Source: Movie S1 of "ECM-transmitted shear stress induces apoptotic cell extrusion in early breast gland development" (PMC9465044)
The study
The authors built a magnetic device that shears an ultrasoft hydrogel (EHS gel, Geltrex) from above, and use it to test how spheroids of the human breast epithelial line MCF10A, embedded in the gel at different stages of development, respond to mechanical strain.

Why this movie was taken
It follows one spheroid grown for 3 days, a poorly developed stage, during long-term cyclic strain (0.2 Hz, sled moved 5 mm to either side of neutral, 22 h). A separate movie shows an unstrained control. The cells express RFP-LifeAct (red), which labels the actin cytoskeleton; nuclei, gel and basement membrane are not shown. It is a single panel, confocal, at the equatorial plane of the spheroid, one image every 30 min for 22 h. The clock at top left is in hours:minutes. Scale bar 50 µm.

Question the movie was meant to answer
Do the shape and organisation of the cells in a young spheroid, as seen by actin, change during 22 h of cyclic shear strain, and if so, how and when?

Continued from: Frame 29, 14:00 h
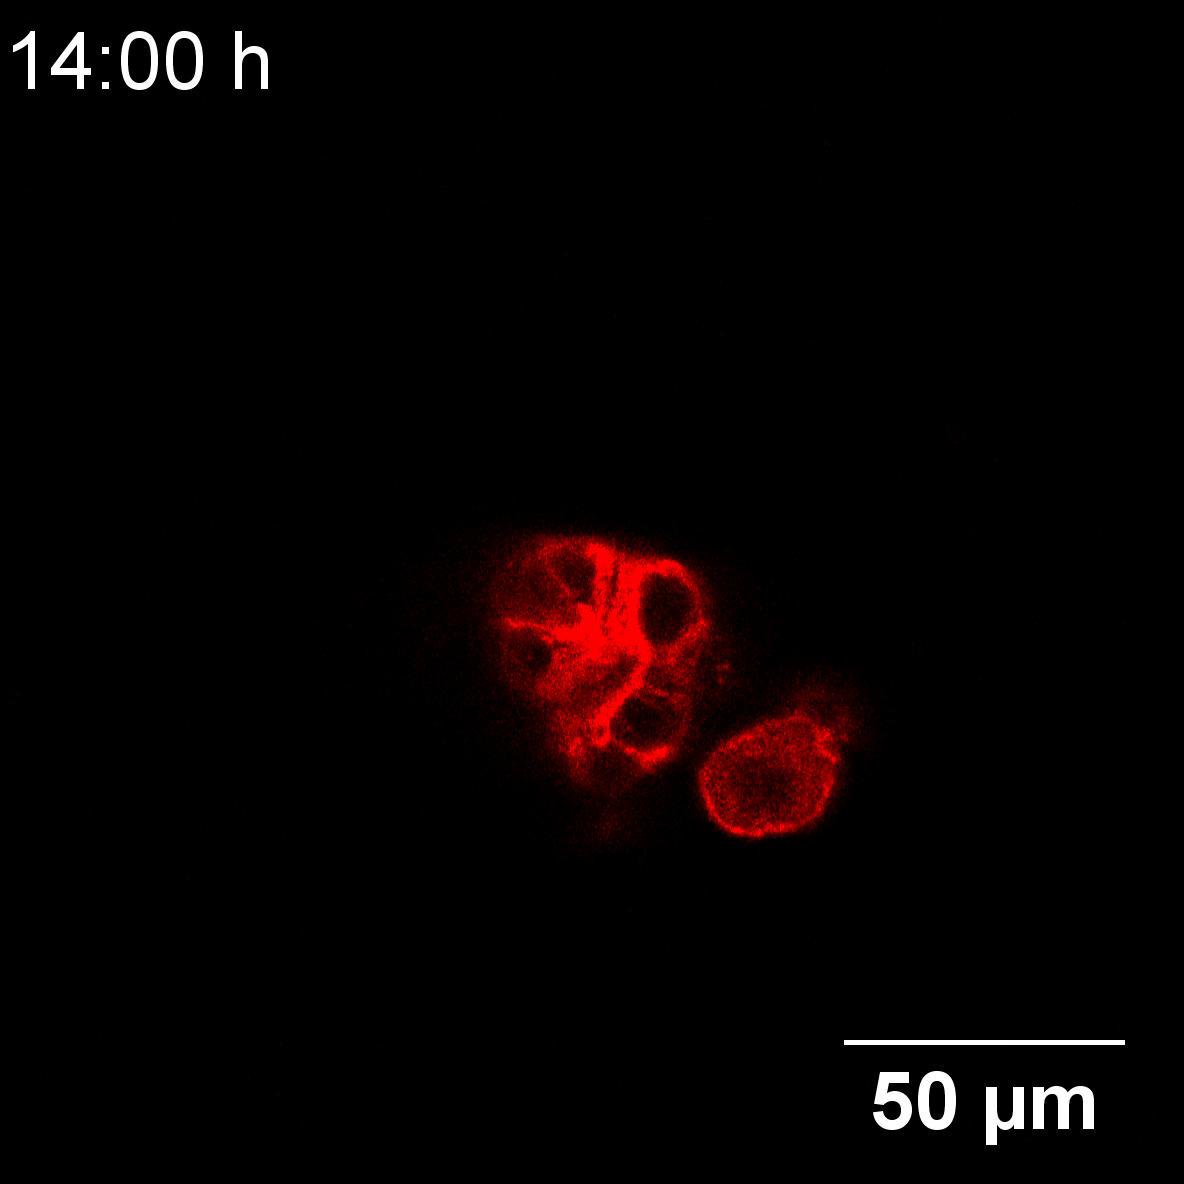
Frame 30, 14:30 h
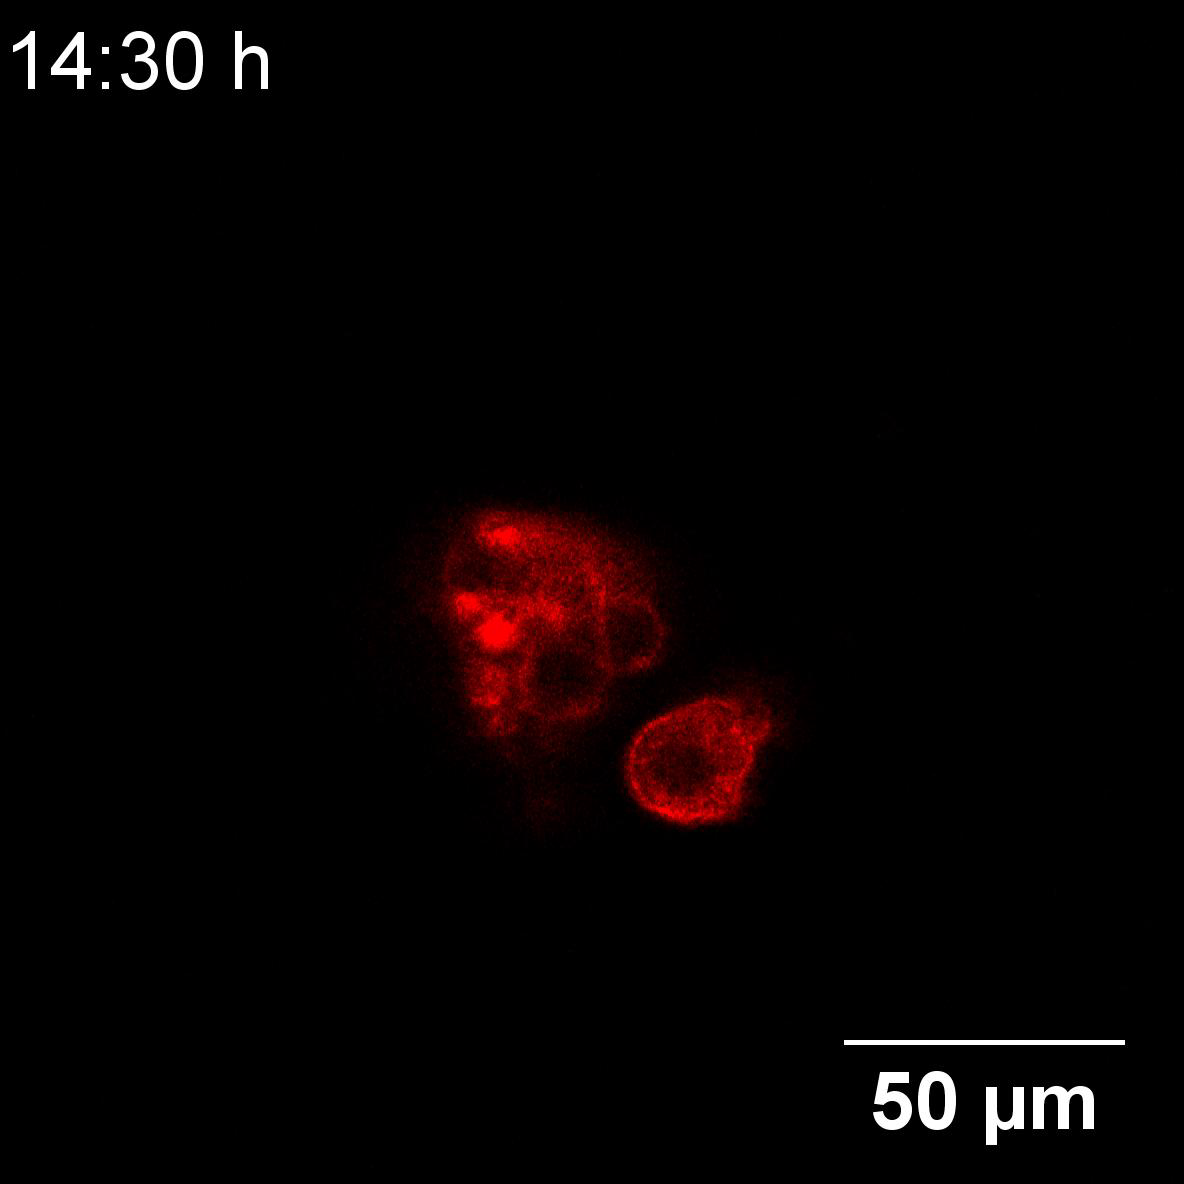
The core breaks up its star-like actin hub, or turns it out of the plane, so the rosette seen at 14:00 was short-lived. LifeAct now sits in a few compact patches, the largest about 6–7 µm across, on the side away from the projecting cell. The remaining contacts are thin and faint around a cell roughly 15 µm wide and a smaller one bulging beside it. The projecting cell has not dimmed to match, so the loss is local to the core. Tilt is the likeliest cause, with real disassembly of junctional actin possible. The patches could be grazed cortices, contracted cell remnants or dying cells.

The projecting cell stays intact at about 22 µm, with a darker centre, probably the nucleus. Its core-facing cortex remains smooth, while the outer side thickens where the hazy partner overlaps it. The gap to the core is now about 7 µm, yet both shift 10–14 µm in the same direction, so gel movement or a hidden link still carries them together. No crawling protrusion is visible.

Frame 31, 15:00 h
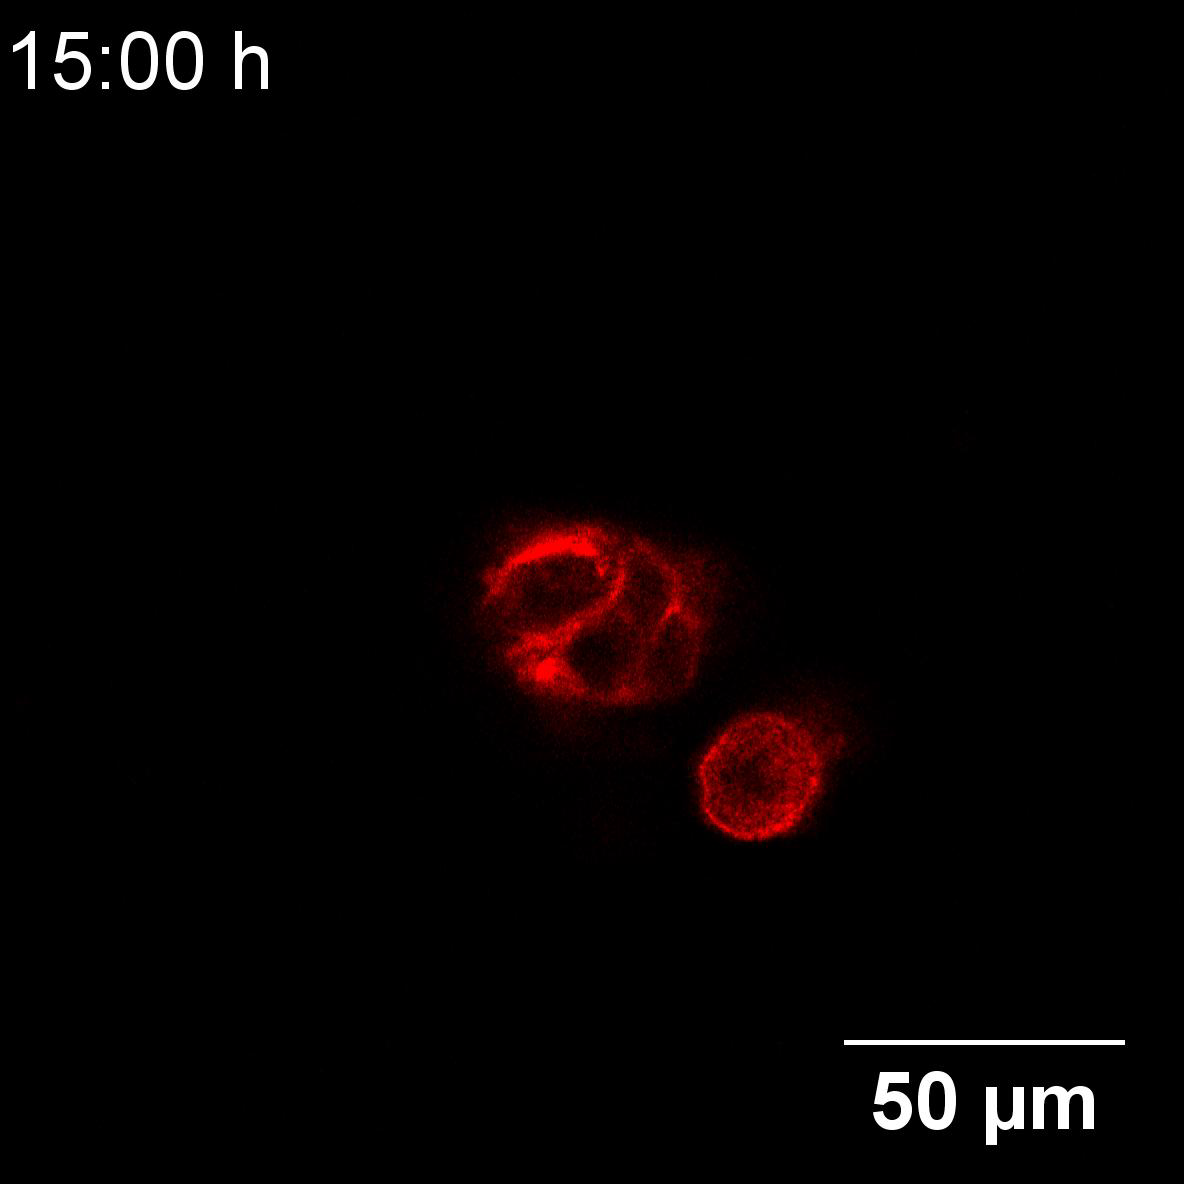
The core again shows intact, actin-bounded cells, so its junctions had not been lost. About four or five profiles now fit together inside a smooth outline of roughly 41 × 33 µm. A continuous curved LifeAct contact separates a large oval cell, about 23 µm long, from a wedge-shaped cell and a darker neighbour. This quick recovery supports tilt over the disassembly or cell death I considered at 14:30, although rapid junction remodelling could contribute. One compact patch remains where the contact meets the core's edge.

The oval cell carries a thick band of cortical actin, about 20 µm long, along its gel-facing side. Uneven cortical tension or matrix engagement could build it, as could overlapping cortices; it bears no spikes.

The projecting cell is nearly circular again, about 22 µm across, so its blunt shape was transient, and its partner fades further. The gap to the core widens slightly, to about 9 µm, with no visible bridge. Both still shift the same way, and without a protrusion this looks like passive carriage more than crawling.

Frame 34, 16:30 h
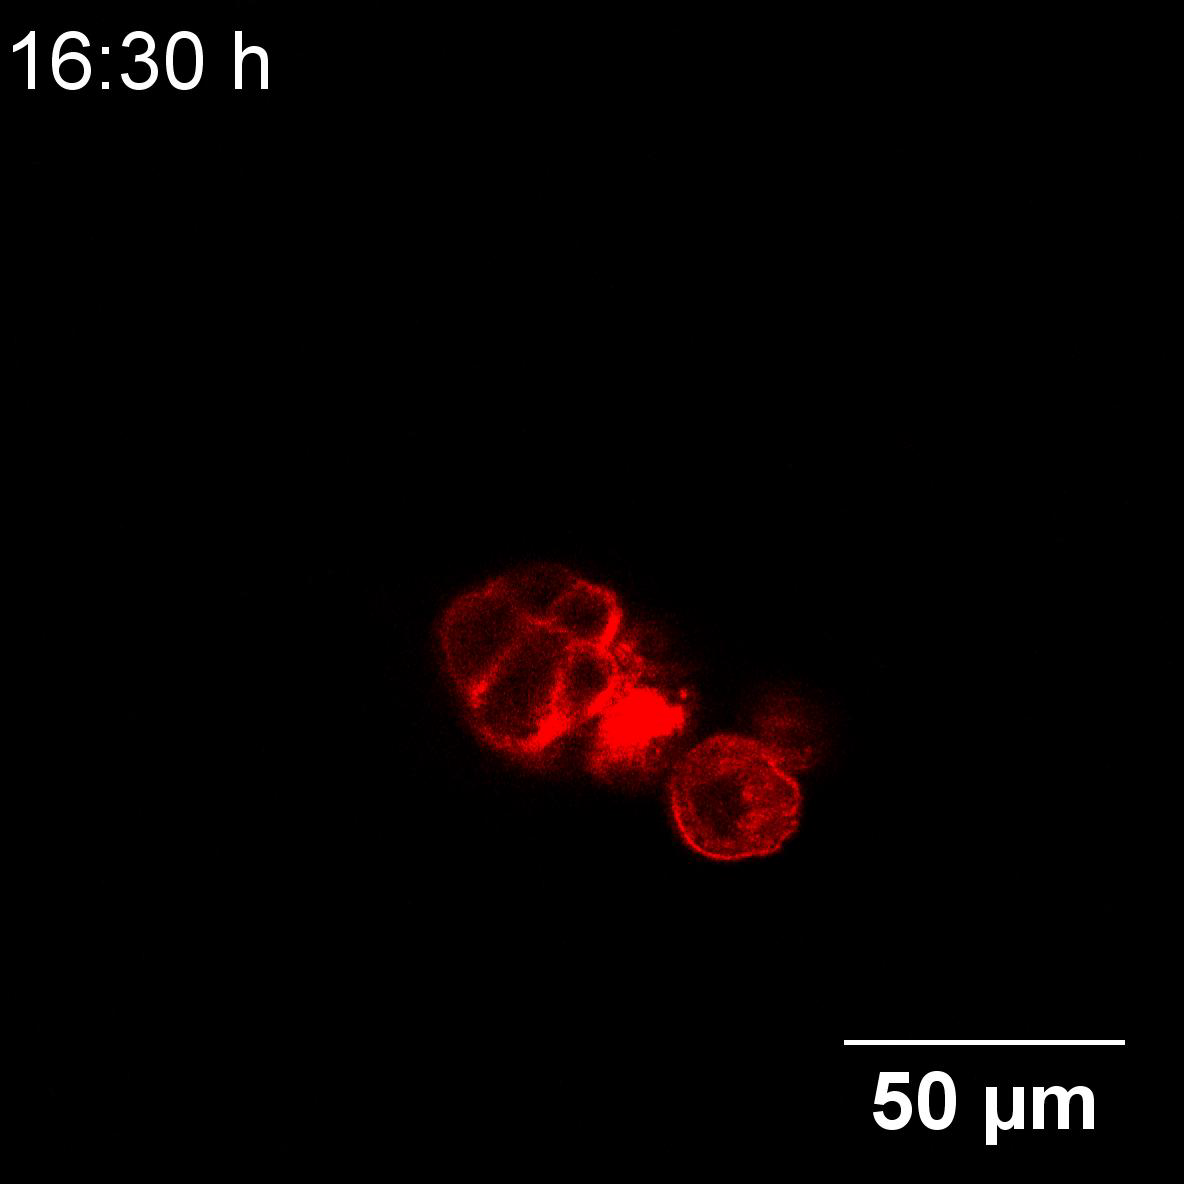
The spheroid's core stays cohesive, but a very dense actin mass now fills the space between it and the projecting cell. At 15:30 one core cell bulges outward above a thick LifeAct seam; by 16:00 it, or the cell replacing it in the section, is packed back into a rounded outline, so this end does not shed a cell. Haze then appears on the side facing the projecting cell, and by 16:30 a mass about 16 × 12 µm lies there, with small knobs around it. Its strength and granular edge suggest a contracted, blebbing cell, perhaps dying and being extruded. The preceding haze, however, fits a cell tilting into the plane with its cortex grazed, and one frame cannot decide.

The mass nearly bridges the two bodies, supporting the hidden link suspected since 14:00, so the gap alone did not prove detachment.

The projecting cell remains intact, about 23 µm across. LifeAct collects on its outer side, where the edge is ragged at 15:30 and only slightly scalloped later, without a crawling protrusion.

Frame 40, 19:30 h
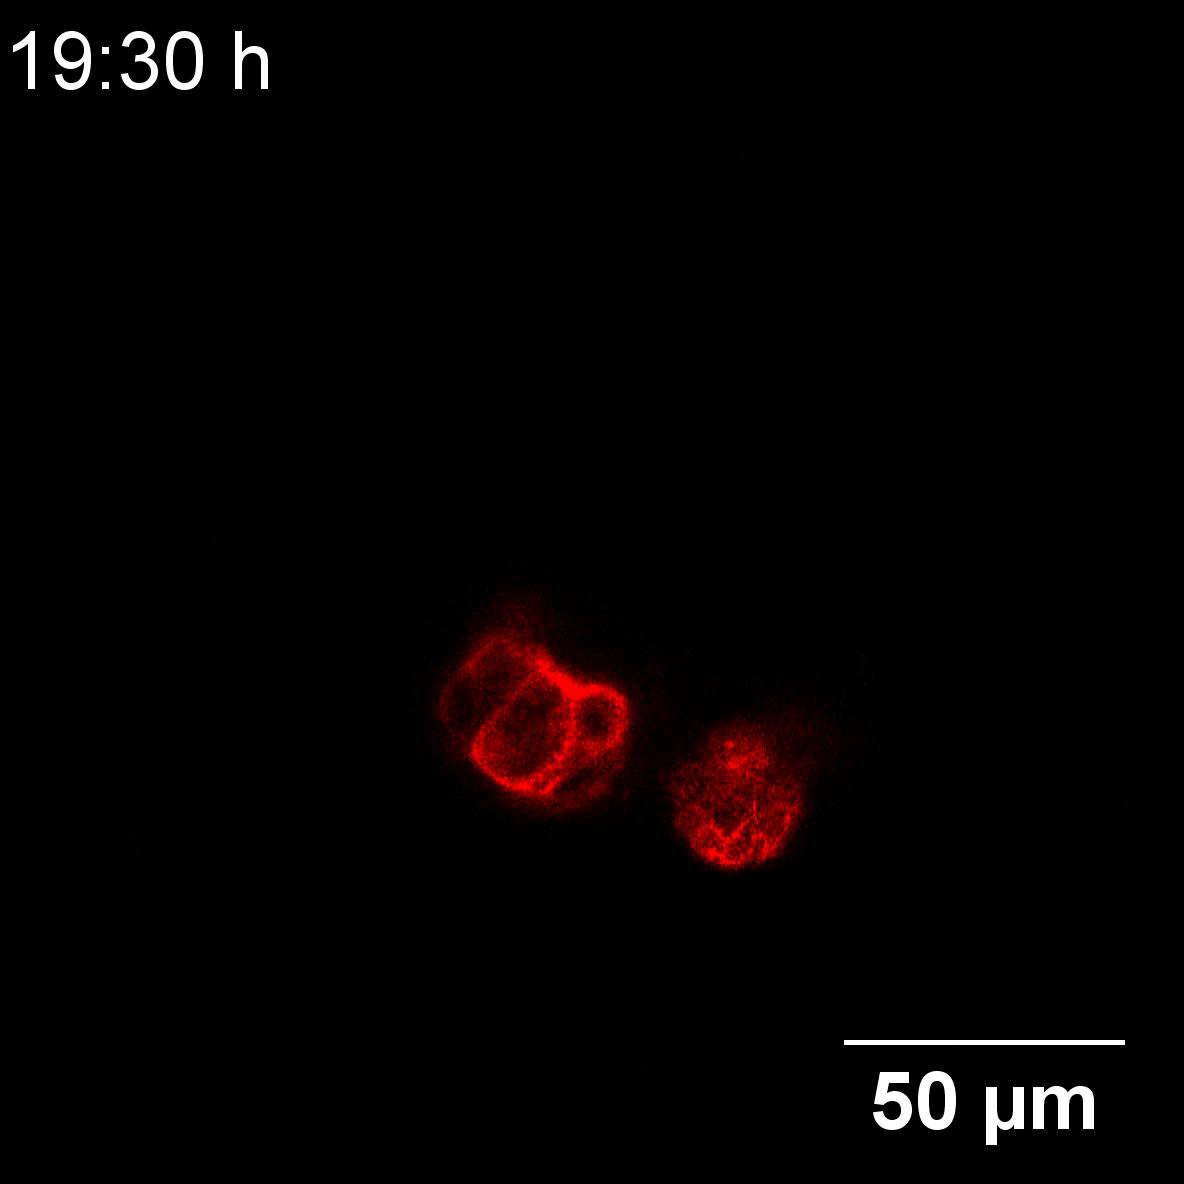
The projecting cell probably begins to die, while the core keeps reshuffling. Up to 16:30 that cell was about 23 µm across, with a thin continuous cortex around a darker centre. At 17:00 a dense, knobbly profile about 18 µm wide takes its place beside the same hazy partner, packing about as much LifeAct signal into roughly 60% of the area. Contraction with blebbing, as in early apoptosis, fits this best. By 17:30 it is a thick, irregular ring; it regains about 22 µm by 18:00, but mottled patches and then a fine LifeAct mesh fill it through 19:30 in place of the smooth rim. This is therefore not a clear recovery, although a cut through a living cell's surface could also give mottling and mesh.

The mass between core and cell is largely gone by 17:00. Small bright fragments remain at the core's edge where it lay, so it is unlikely to be the dense profile displaced; its own fate stays unclear.

The core elongates to 45–50 µm at 17:30, with thick actin along one flank. It almost touches the projecting cell at 18:00, then lies about 8 µm from it by 19:30, when its section is only about 36 × 29 µm, probably partly through tilt. A thickly ringed compartment, 11–13 µm wide from 19:00, bulges at the surface, so it is more likely a small, tense cell than a lumen. No cell crawls into the gel.

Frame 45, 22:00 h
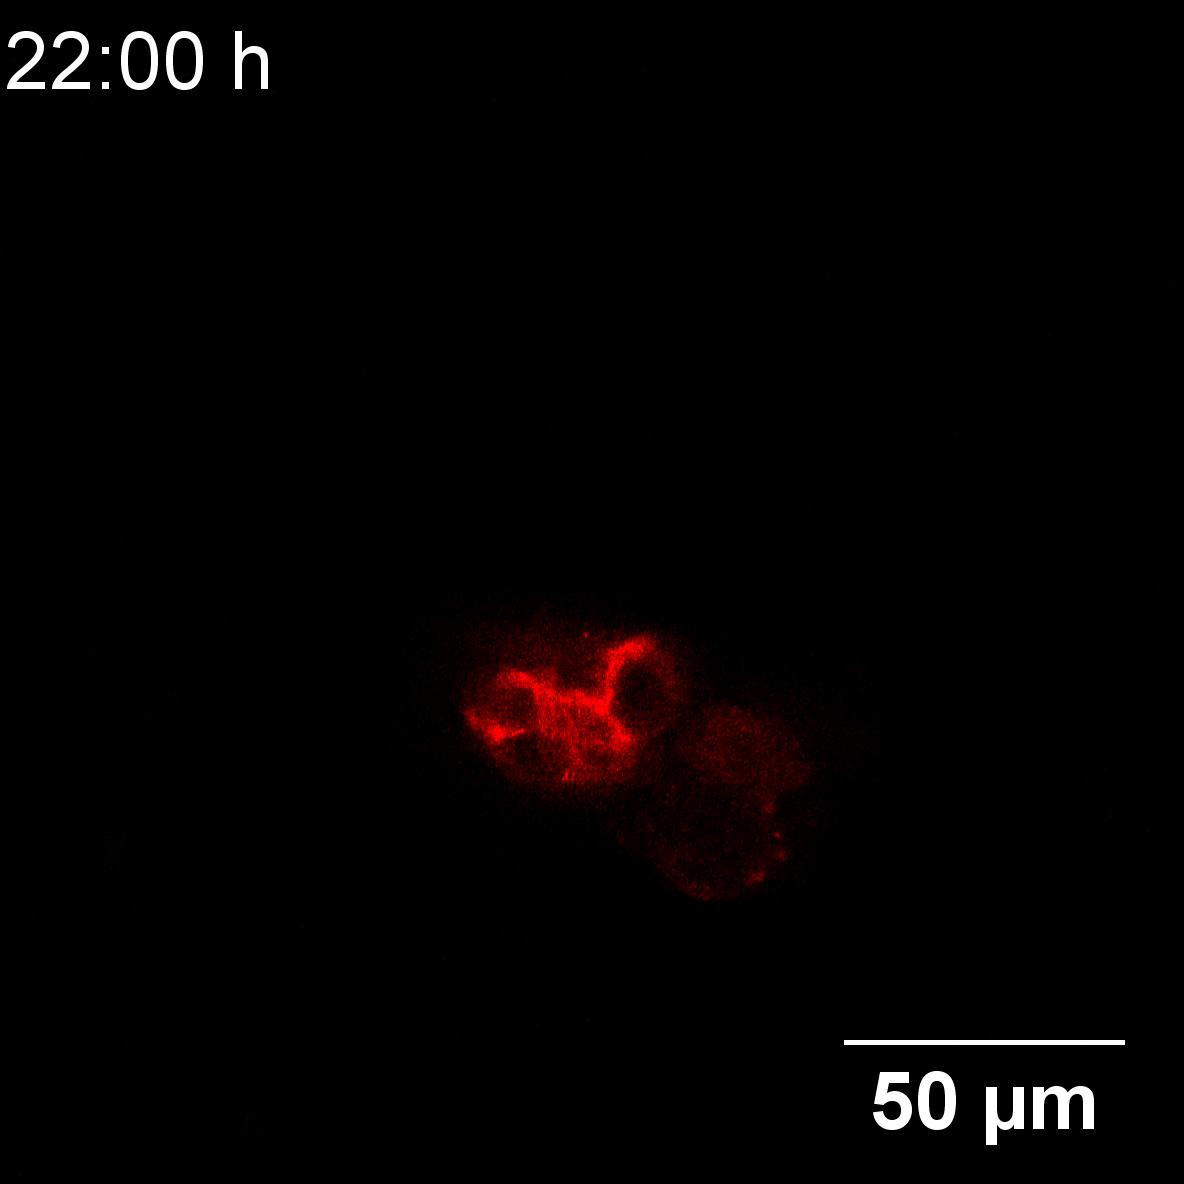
The projecting cell's death, probably under way since it shrank and blebbed at 17:00, now runs to its end, while the core stays organised. At 20:00 the cell's mesh breaks into lobes, including a round body of about 12 µm. By 20:30 LifeAct in the main outline has dropped by about 60% from its 19:30 level, and by 22:00 by nearly 80%, leaving a faint outline about 28 µm wide with scattered dots at its rim. The round body stays brighter until 21:00, then spreads to over 20 µm, turns evenly diffuse and fades. The core's contacts stay bright, so bleaching is not the cause. Fragmentation, then swelling and loss of cortical actin, fits apoptosis ending in membrane failure, although the round body could be the old partner and no death marker is present. Tilt explains this less well, since the remnants persist for 1.5 h.

The core shows a thick actin ring of about 20 µm at 20:30–21:00, then two compartments under one cortex divided by a thin septum at 21:30. Its section is by then only about 35 × 30 µm with out-of-focus haze around it, so the plane probably cuts near one end of the core; that explains the changes at least as well as mitotic rounding and division. By 22:00 thick contacts branch between several cells.

Over 22 h the compact spheroid became lobed and lost this cell without clear invasion. The unstrained control stays one rounded cluster throughout, which fits a role for strain, but it is a single spheroid.

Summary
MCF10A cells build a cohesive ball in which actin cortices, cell–cell adhesion and anchorage to the matrix jointly set shape. At 00:00 this spheroid is compact, with thin actin-rich contacts and no clear lumen. Its cells rearrange, briefly show a surface veil (02:00, 04:00–04:30) and spikes (03:30), and rotate coherently at 05:00–05:30. From 06:30 the spheroid lengthens; by 08:00 it is lobed, with rounded outer cells held by thick contacts. This form fluctuates: it compacts at 10:00, regroups around a large inner cell at 10:30 and turns back by 11:00. Two cells then project at 11:30. One becomes nearly circular, keeps only a faint contact at 13:00 and is separate in this plane by 14:00, consistent with extrusion. It stays whole until 16:30, shrinks and becomes knobbly at 17:00, fragments at 20:00 and fades to dotted remnants by 22:00, so it probably dies. The core repeatedly redistributes actin but remains joined. No cell clearly crawls into the gel. Back-and-forth shifts of the whole spheroid along one axis are carriage, not migration, and tilt probably explains some of the apparent reshuffling.

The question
Partly. Shape and organisation clearly change: a compact cluster (00:00) becomes lobed (08:00), projects rounded cells (11:30–13:00), and shows a cell apart from the core (14:00), which probably dies (17:00–22:00). Thus the spheroid loosens at its edge while the core stays cohesive, without clear invasion. The paper's unstrained control, also grown for 3 days, remains one rounded cluster about 40–53 µm long for 22 h. It too rotates, carries surface fringes and lets a cell bulge (06:00–07:30), but no bulging cell is lost. Rotation, surface activity and brief bulging are therefore not strain-specific; lasting lobes and a separated cell are seen only under strain. With one spheroid per condition, of different starting size, this supports but does not prove that strain causes the loss. Altered tension and adhesion are inferred, apoptosis is unmarked, and one plane cannot follow every cell or prove complete detachment.

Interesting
1. The projecting cell seems to leave intact and show signs of death hours later (13:00–17:00 and after). Loss of anchorage could trigger death rather than death causing extrusion; detached MCF10A cells are known to undergo anoikis, although another human mammary line dies without apoptosis (PMC4669778). Confidence: moderate for the order, low for the mechanism. Test with 3D imaging, nuclear and live caspase-3/7 reporters, a membrane-integrity dye and caspase inhibition.

2. Dense contact actin rises by 03:30, hours before cells exit, peaks near 09:00 and falls as they leave. The control also brightens, but less. Junctions may reinforce under load, or contractility may rise and expel cells. Confidence: low, because oblique cuts broaden contacts and the brightest signal is clipped. Test by unsaturated 3D actin quantification in several strained and control spheroids, phospho-myosin and vinculin staining, junctional laser ablation and myosin inhibition.

3. Rotation continues under strain but becomes uneven between 08:00 and 09:30, as lobes grow, and reverses by 11:00, whereas the control turns mostly one way. Stronger anchorage at some sites or an incomplete basement membrane could disrupt collective crawling. Confidence: moderate for rotation, low for the cause. Test by tracking nuclei in 3D with labelled laminin and gel beads, with and without strain, and by blocking integrins.

